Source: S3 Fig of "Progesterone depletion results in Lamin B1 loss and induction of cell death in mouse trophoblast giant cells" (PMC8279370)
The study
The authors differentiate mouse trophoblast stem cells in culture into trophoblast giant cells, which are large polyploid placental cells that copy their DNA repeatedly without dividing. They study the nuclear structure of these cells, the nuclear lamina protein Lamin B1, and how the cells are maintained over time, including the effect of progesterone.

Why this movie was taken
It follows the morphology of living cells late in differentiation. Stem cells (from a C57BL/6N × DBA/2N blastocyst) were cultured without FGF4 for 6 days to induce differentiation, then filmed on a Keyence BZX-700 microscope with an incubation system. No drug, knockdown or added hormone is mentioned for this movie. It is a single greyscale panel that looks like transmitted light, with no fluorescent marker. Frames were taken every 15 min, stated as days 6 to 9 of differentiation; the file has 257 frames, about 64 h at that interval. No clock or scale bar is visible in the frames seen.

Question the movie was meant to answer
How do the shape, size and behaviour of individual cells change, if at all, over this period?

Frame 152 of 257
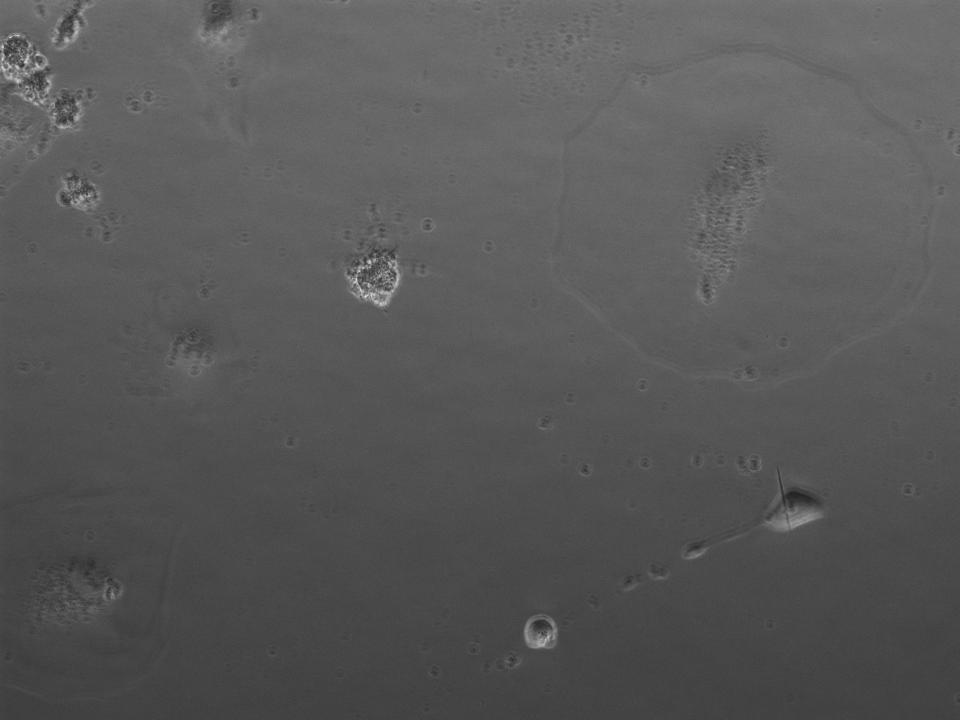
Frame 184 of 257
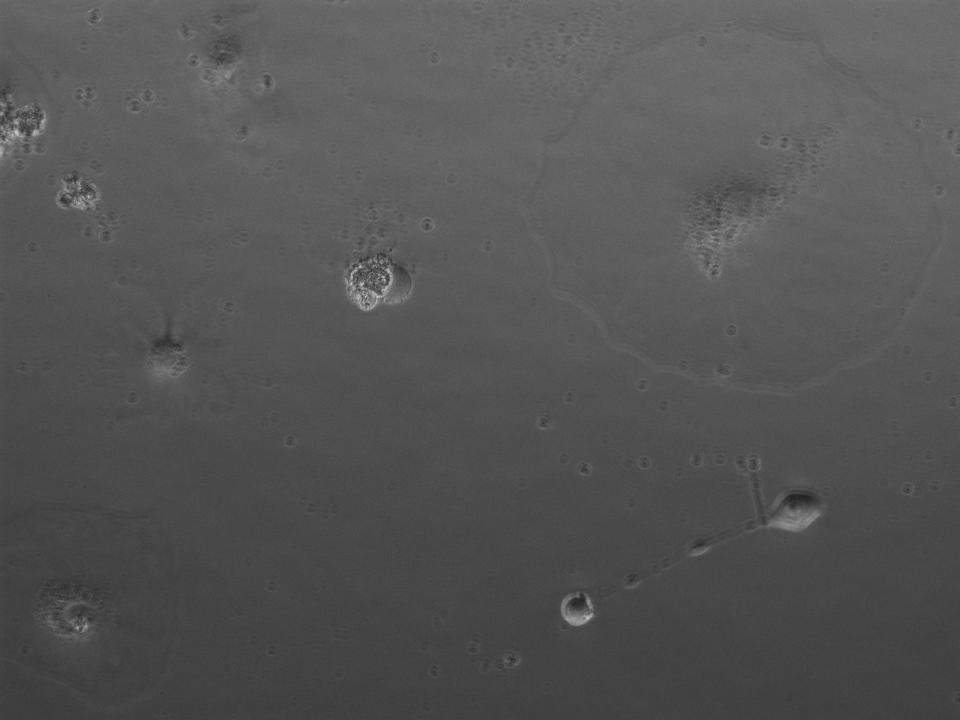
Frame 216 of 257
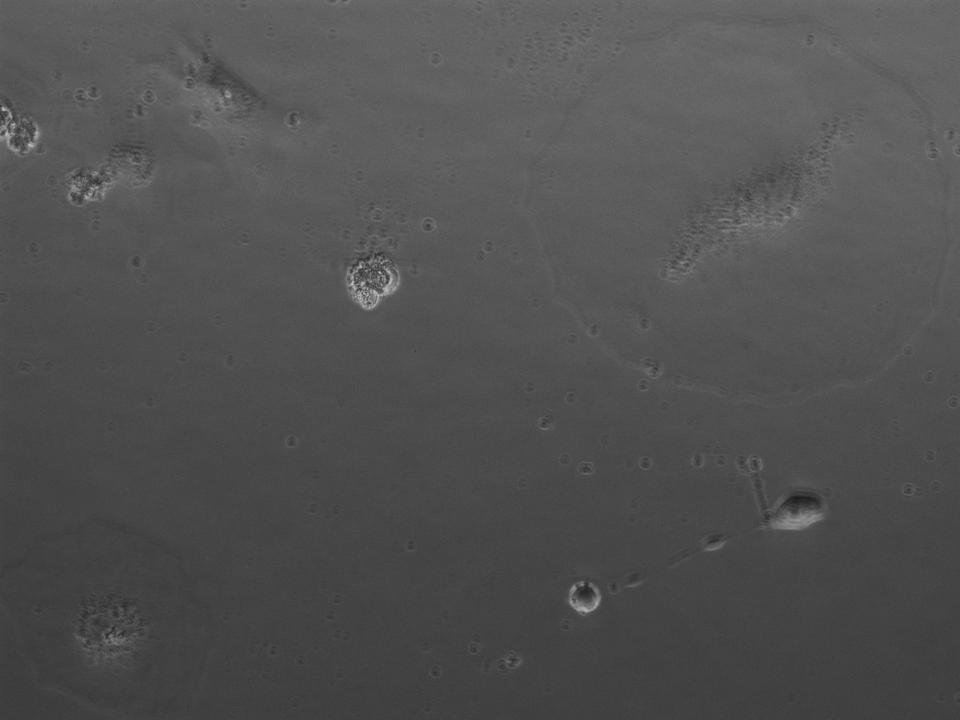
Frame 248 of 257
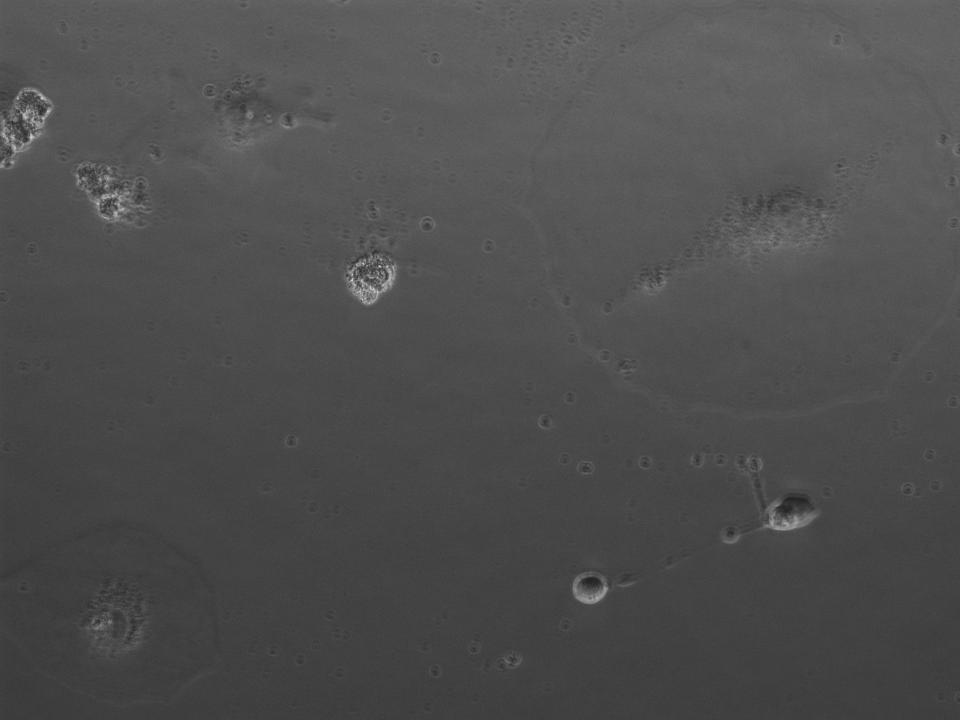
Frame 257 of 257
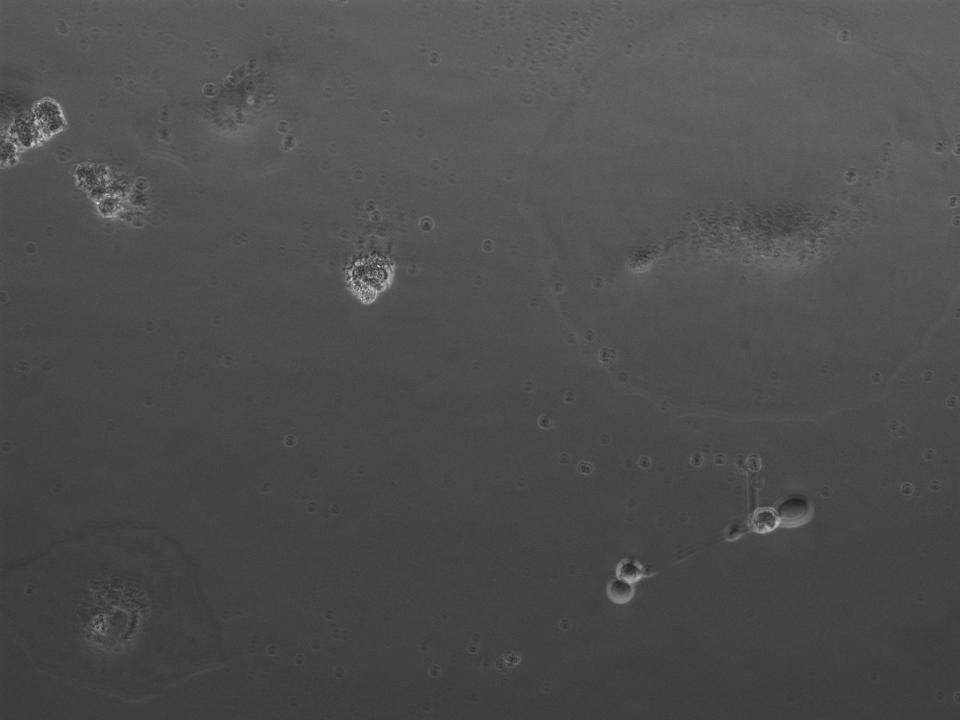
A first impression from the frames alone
Both ends of the severed tail swell within the same short period after about 38 hours. Seen: the rounded inner end and the thicker outer piece, separated by a thin beaded strand, stay compact for many hours; by 257 both have a smooth swelling beside the original body. Inference: near-simultaneous failure suggests either a common cytoplasm or pressure through the strand, or two fragments running out of the same limited supply (ATP, proteins that cannot be replaced without a nucleus) at the same age. A shared change in medium or light is also possible, but neighbouring cells show no comparable blebbing.

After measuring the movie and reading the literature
Severed cell tail's two ends die together
In one tail torn off a placental giant cell (1 of 1 seen), two blobs joined by a thin strand moved for about 30 hours, then fell still within 15-60 minutes of each other and about five hours later each grew a clear blister; that this is death, that no nucleus is present and that the strand links their fates are untested.

Untested first: nothing in this movie tests death, absence of a nucleus or cytoplasmic continuity directly, and there is one severed tail. The only available coupling test, co-variation of the two ends before they stop, was null.

The mother cell moves its nucleus out of the lower edge by about frame 34, leaving a fan that folds into a cord by frame 88 and comes free at 104-109. It gathers into an outer spread piece and an inner ball joined by a beaded strand. Neither holds a nucleus of the mother's size; a small dotted ring leaves a micronucleus possible.

The swelling is genuine, 2 of 2 ends. The outer piece separates a clear blister at 247-249 and the inner ball extrudes one from 250. By threshold the outer starts at 244, so the gap is 2-3 or 5-6 frames depending on the criterion. Drift, focus and repeated frames do not explain it.

Measuring movement adds an earlier event. Both ends are restless for about 30 hours and then fall quiet: midpoints 228.6 and 227.4, gap 1-4 frames across filters. Three other living cells do not arrest, although two sag mildly and a further upper-left cell rounds at 238-242, so a shared environment is unlikely but not excluded.

The blister itself is ordinary. The nucleated central cell rounds at 138 and grows a similar one at about 156-168, as expected of terminal swelling. So loss of a nucleus is not needed for it. That cell did not show a quiet phase beforehand, and a second dying cell showed no clear blister in the short time left. Prompt blebbing of freshly cut anucleate fragments is a different behaviour.

What remains is the shared timing in one fragment. Two lobes of equal age running out of the same supply is my leading cause (0.4); something passing along the strand is close behind (0.3). The strand probably transmits force, which may have helped trigger the second blister but cannot explain the earlier arrest. Coincidence (0.15) cannot be dismissed with n = 1 chosen after the fact.

The passages read in the paper report only 'explosive death' in this movie; Fig 6, S5 and S7 do not address fragments. No report of linked lobes dying together was found. Cutting the strand during the active period, with cytosolic, DNA and viability dyes, would decide.

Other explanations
1. Shared clock, no exchange (0.4): both pieces lost nuclear supply together. For: same origin and age, null co-variation beforehand. Against: needs timing within about 1-3% of 30 h in unequal pieces. 
2. Coincidence (0.15): two independent arrests within 1-4 frames in a window of about 130 frames have roughly a 2-6% chance, but the event was chosen after it was seen and n = 1, so this is not a formal test. 
3. Medium, temperature or light (0.1): for: an upper-left cell rounds at 238-242, mild activity sag in two neighbours, slow dimming through the movie. Against: smooth brightness at 237-257, the three other living cells do not arrest, death events scattered (about frames 3-8, 59, 138, 240). The big brightness fall at 84-92 (110.7 to 95.3) precedes separation. 
4. Mechanical trigger of the second blister (about 0.2 as a contributor, not exclusive): for: outer first, bead stretches, inner ball moves toward the outer. Against: cannot explain the earlier joint arrest; the inner bleb may itself push the ball. 
5. A nucleus or micronucleus in a piece (about 0.1, not exclusive): a dotted ring of about 10-15 px in the outer piece at 106-150, far smaller than the mother nucleus; a vacuole or inclusion is likelier. 
6. Motility blebs: unlikely (about 0.07); the clear part persists to the end, holds no granules and follows stillness, but only 8-10 frames remain after onset. 
7. Imaging artefact: not supported.

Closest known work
Nearest opened paper: PMC4552846 (passages): anucleate fragments of Dictyostelium and human leukocytes, cut by needle, bleb. Same: nucleus-free fragments with blebs. Differs: prompt, repeated motility blebs, no late terminal blister, no linked twin lobes. 
PMC5216131 (opened, passages): apoptotic cells progress from blebbing to ballooning (DFNA5/GSDME). Same: terminal balloon. Differs: whole nucleated cells, caspase-3; no caspase data exist for this fragment. 
PMC12341899 (opened, passages): enucleated Amoeba proteus migrate; cites survival up to 2 weeks. Differs: organism, no death dynamics. 
PMC7500557 (opened, keyword search gave no match). 
PMC12697764, PMC8720079 (secondary necrosis), PMC7226329 (nanotubes): listings only. 
What is left as new: only the close timing of arrest and of late blistering in the two linked lobes of one spontaneously torn tail, n = 1. Searches 19-22, 26-28, 33-35 found no such report, limited to open-access titles and abstracts.

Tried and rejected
Outer segmented area as onset measure: rejected, the mask intermittently includes the upright fibre. Raw correlation of the two activities (0.38): includes the shared decline; before arrest it is null, raw (0.02, 0.08) and detrended. First central-cell region was misplaced and missed its blister; the corrected region shows rounding at 138 and a jump at 164, so the measure detects a visible case. First robustness script returned nothing; a leaner one worked. Strand-bead arrest fit (230.8, interval 220-247) is too loose. The first reader's 'neighbouring cells show no comparable blebbing' needs amending: the central cell made a similar blister at about 156-168. My own earlier claim that whole cells show the same arrest-then-blister sequence is withdrawn: the central cell has no comparable quiet phase.

